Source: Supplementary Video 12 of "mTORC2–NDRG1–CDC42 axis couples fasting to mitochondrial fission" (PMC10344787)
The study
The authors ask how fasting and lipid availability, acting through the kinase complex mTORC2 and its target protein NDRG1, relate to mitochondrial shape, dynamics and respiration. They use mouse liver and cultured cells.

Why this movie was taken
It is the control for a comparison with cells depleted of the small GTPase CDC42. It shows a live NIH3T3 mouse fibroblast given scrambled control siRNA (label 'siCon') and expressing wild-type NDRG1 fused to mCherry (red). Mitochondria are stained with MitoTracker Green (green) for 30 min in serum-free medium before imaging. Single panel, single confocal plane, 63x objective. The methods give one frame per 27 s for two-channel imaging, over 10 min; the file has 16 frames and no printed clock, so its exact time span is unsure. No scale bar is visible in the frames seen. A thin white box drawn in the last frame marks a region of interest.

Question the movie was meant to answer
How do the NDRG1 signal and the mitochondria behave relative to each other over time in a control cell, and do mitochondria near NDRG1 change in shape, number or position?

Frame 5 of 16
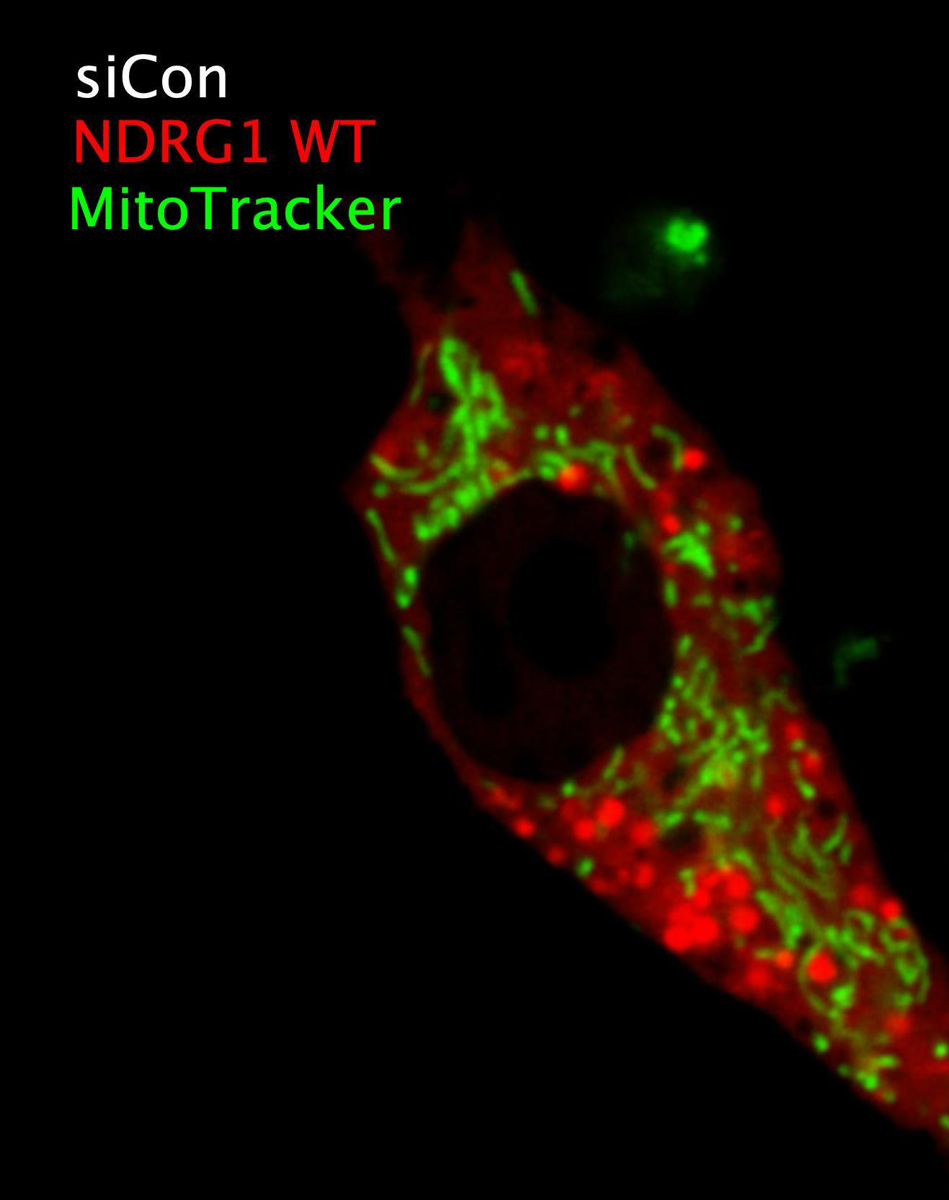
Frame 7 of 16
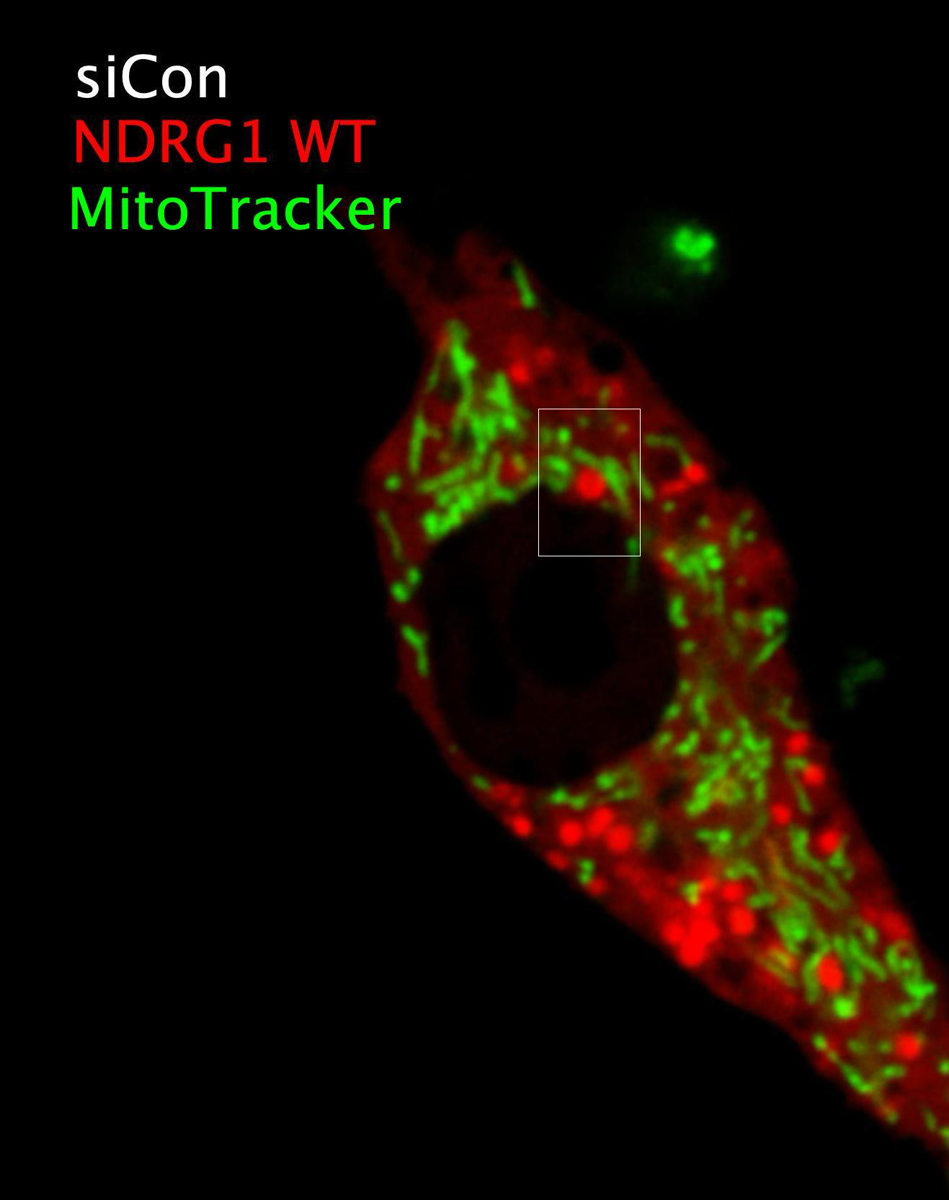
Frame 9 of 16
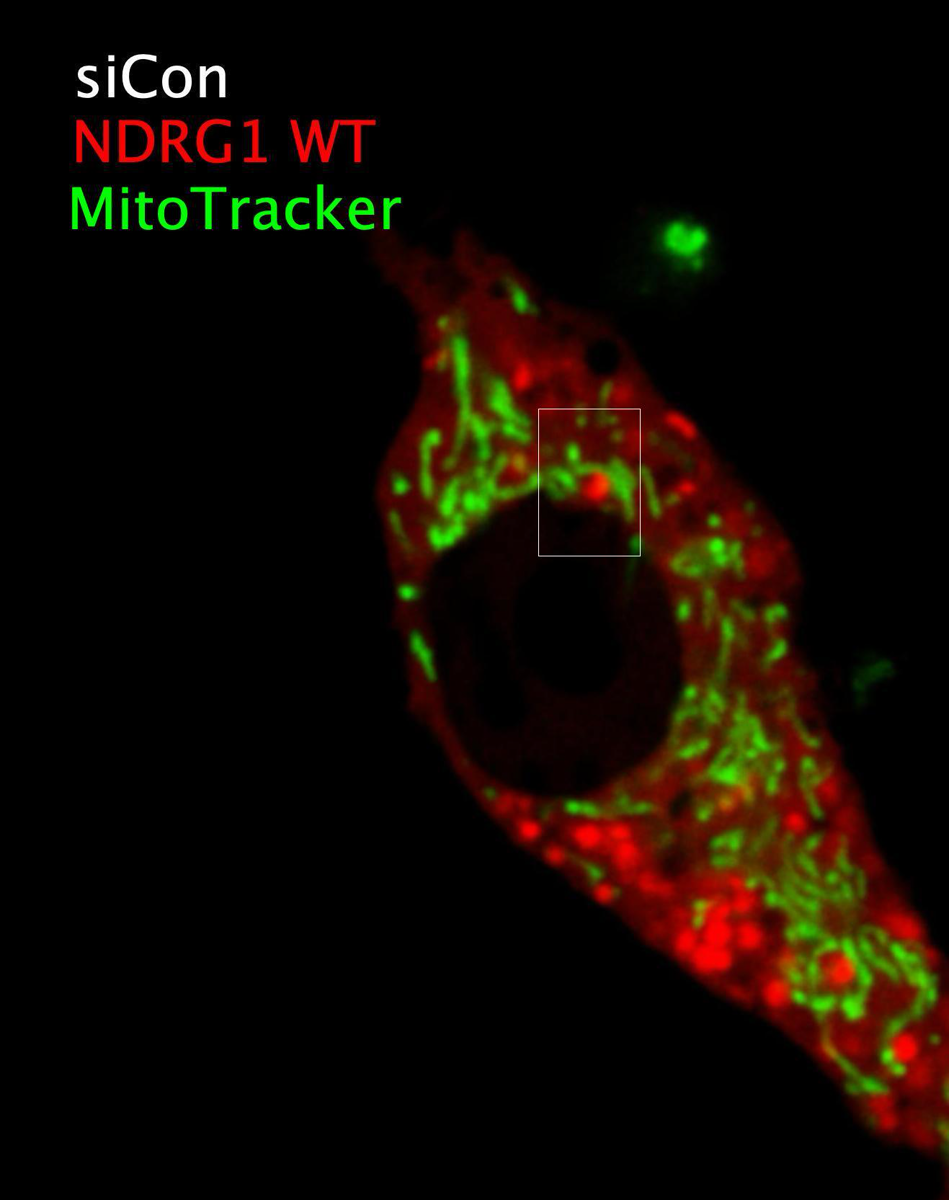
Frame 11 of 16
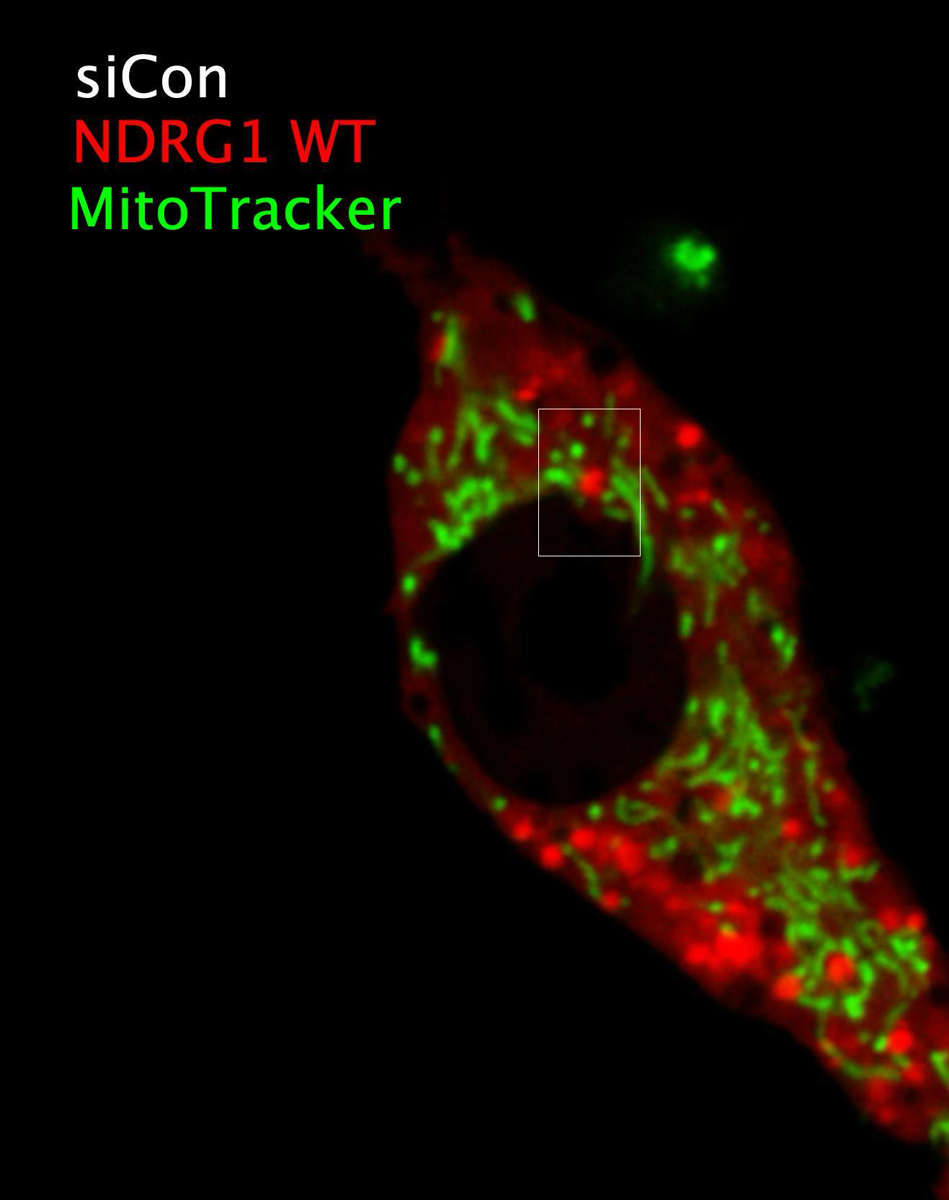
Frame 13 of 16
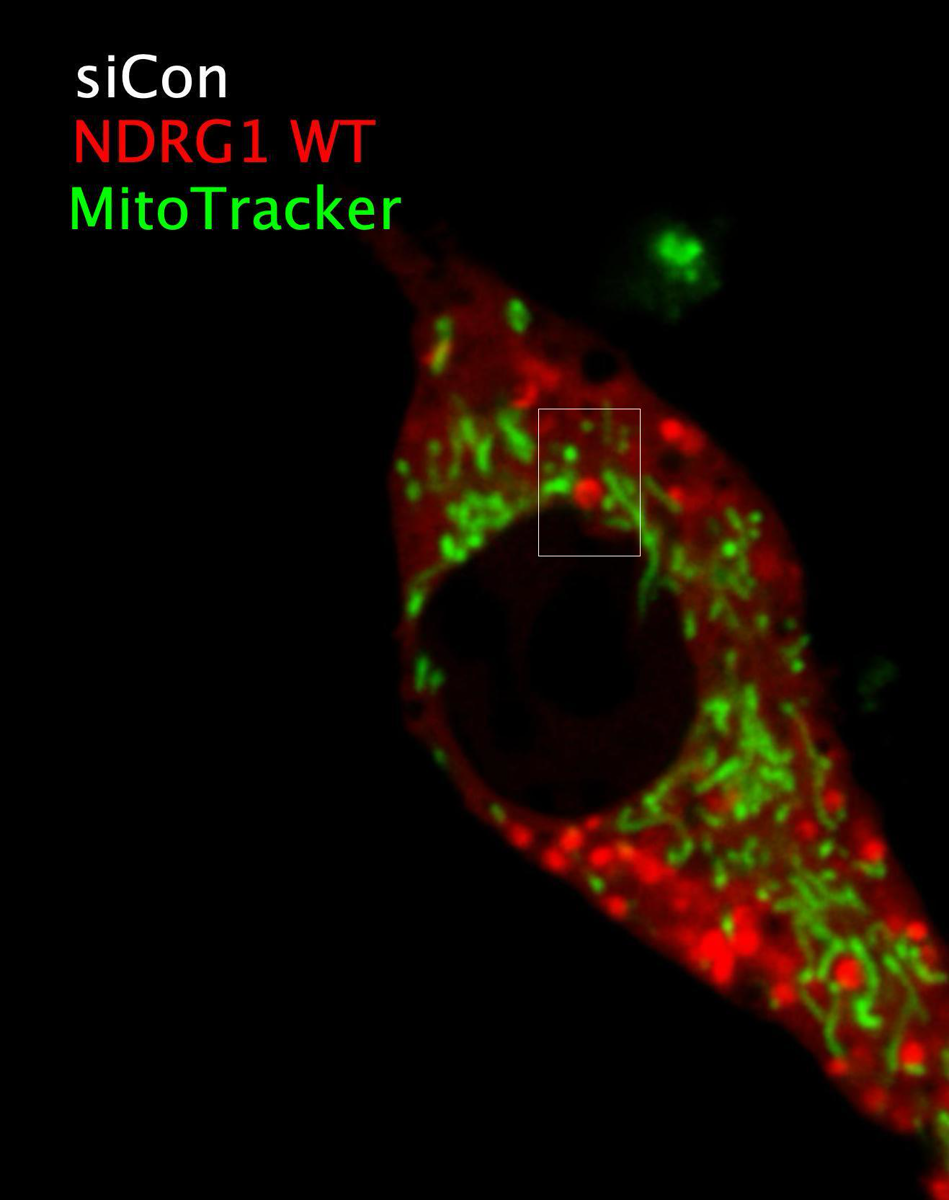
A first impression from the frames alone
A mitochondrial bridge over an NDRG1 body passes through strong overlap, then is lost while the body stays in the gap. Seen: the NDRG1 body settles beneath a MitoTracker bridge (frames 6-9), overlaps it strongly in frame 10, and from frame 11 to 13 sits between a cluster and a group of rods with no detectable bridge. Faint signal returns between the groups in frames 14-16. Inference: the order of events (residence for minutes, then overlap, then loss) fits division at an NDRG1-bearing vesicle. It also fits the bridge sliding out of the single plane. Known: endosomes and lysosomes can mark mitochondrial division sites in other cells.

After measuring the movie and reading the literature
Mitochondrial strand disappears beside an NDRG1 body
In one control mouse fibroblast, a thin mitochondrial strand arching over an NDRG1-rich body parts at the body's edge and vanishes within about a minute; the authors already print this event as their example of fission, and one optical slice cannot separate a cut from the strand pulling back or leaving focus.

No test of division can be run on this movie: it is one plane every 27 s, with no matrix-continuity or DRP1 marker. What follows concerns one event in one cell.

An NDRG1-mCherry body rests against the nucleus beneath a thin mitochondrial strand. The first reader saw the strand pass through overlap with the body and vanish. That is real. The weakest green link between the left cluster and right group is 72-109 in frames 6-9, 45 in frame 10 and 9-11 in frames 11-13. Green over the body peaks in frame 10. Bleaching, green saturation and repeated frames do not explain it.

Two details matter. In frame 10 the strand parts about 14 px left of the body's centre, at its rim, while the stub over the body is still joined to the right group; the stub is gone by frame 11. And the left junction was already the dimmer one in frames 6-7, beside a separate bead. The body also overlapped green in frames 4-5, but that was the tip of another rod, which itself changed by frame 6, so it does not show that overlap is harmless.

I infer three readings: division (about 40%), local movement out of plane (about 35%) and retraction of a tip that only touched its neighbour (about 25%). For division, Video 6 shows a cleaner separation with both halves kept, and in the siCdc42 box a rod tip stays on its body: 1 of 2 boxes inspected. Against it, rods and pieces newly appear beside the gap in frames 10-11 and some green returns in frames 14-16.

I tested chance proximity by shifting the body positions. Mitochondrial signal was lost near bodies more than expected in this cell (2.1% v 1.0%, p = 0.016), but not in the other wild-type cell (p = 0.43), siCdc42 (p = 0.52) or, clearly, S336A (p = 0.07): 1 of 4 cells. Lost signal is not division, and cause is untested.

The event is not new. Fig. 6c, siCon, prints this site at 162-270 s, frames 7-11, with arrowheads for contact and divided mitochondria; Fig. 6d,e plot durations and outcomes. Extended Data Figs 8 and 9 do not show this cell. The nearest independent work, PMC8429648, found lysosomes at 43 of 73 divisions but division after only 3 of 100 three-way contacts.

Conclusion: observation confirmed with corrections; fission undecided; already in the source paper. What is left is a caution about where and when the break appears in one printed example.

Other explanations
1) Out-of-plane movement, about 35%. For: one plane at 27 s; objects appear beside the gap at that moment; faint signal returns in frames 14-16. Against: whole-field sharpness does not drop, so it must be local. Not testable without z.
2) Retraction of an adjoining, unconnected tip, about 25%. For: weak left junction, separate ends by eye in frame 4, stub joined to the right in frame 10. Against: bottleneck 93-109 in frames 8-9, though blur between touching objects can give this.
3) Body near an ordinary loss by chance (a claim about cause, overlapping all of the above). Tested with shifted body positions: against it in siCon (2.1% v null 1.0%, null 95% range 0.3-1.7%, p = 0.016); not excluded in WT (0.19 v 0.16%, p = 0.43), siCdc42 (0.47 v 0.47%, p = 0.52) or S336A (1.33 v 0.87%, p = 0.07). Intensity-matched loss far from bodies was 0.96, 0.15, 0.33 and 0.53%. So 1 of 4 cells; lost pixels are clustered, one cell per condition, no correction for four tests, and loss is not division.
4) Bleaching, green saturation or splicing: excluded.

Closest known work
PMC10344787 (opened; source, nearest): same cell, site and frames, interpreted as NDRG1-mediated fission. Left over: the break is at the body's rim, the weak left junction, and the frames outside the printed window.
PMC8429648 (opened): lysosomes at 43 of 73 mitochondrial divisions in HeLa; 3 of 100 pre-existing ER-lysosome-mitochondrion contacts led to division. Same kind of event, different marker, with ER and DRP1 timing.
PMC1952073 (opened): NDRG1 on perinuclear recycling endosomes, binds PI4P and Rab4a; vesicles average 50 nm (30-300 nm), much smaller than this roughly 1 um body; mitochondria not the subject.
PMC10095118 (abstract only): Golgi PI4P vesicles and actin at mitochondrial division; no NDRG1 in the abstract.
PMC10998583 (abstract only): thin mitochondrial tails that disconnect under tension.

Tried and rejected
Whole-movie gap detector: a check returned nothing; the lighter a check flags the site as lost signal (frames 9-11) but not as a two-sided gap, so its gap counts fail the positive control and are not used; only lost-signal fractions are quoted. These went in favour of an association in siCon (2.1 v 0.9% far), and were also raised in S336A (1.3 v 0.55%) and siDnm1l (6.1 v 3.5%), the latter dominated by movement at lag 2 (24 v 17%). Nuclear segmentation as a focus check failed, so focus rests on sharpness and eye. My earlier statement that frames 4-5 show equally strong overlap without loss was narrowed after a check: a different mitochondrion was overlapped and its tip changed.

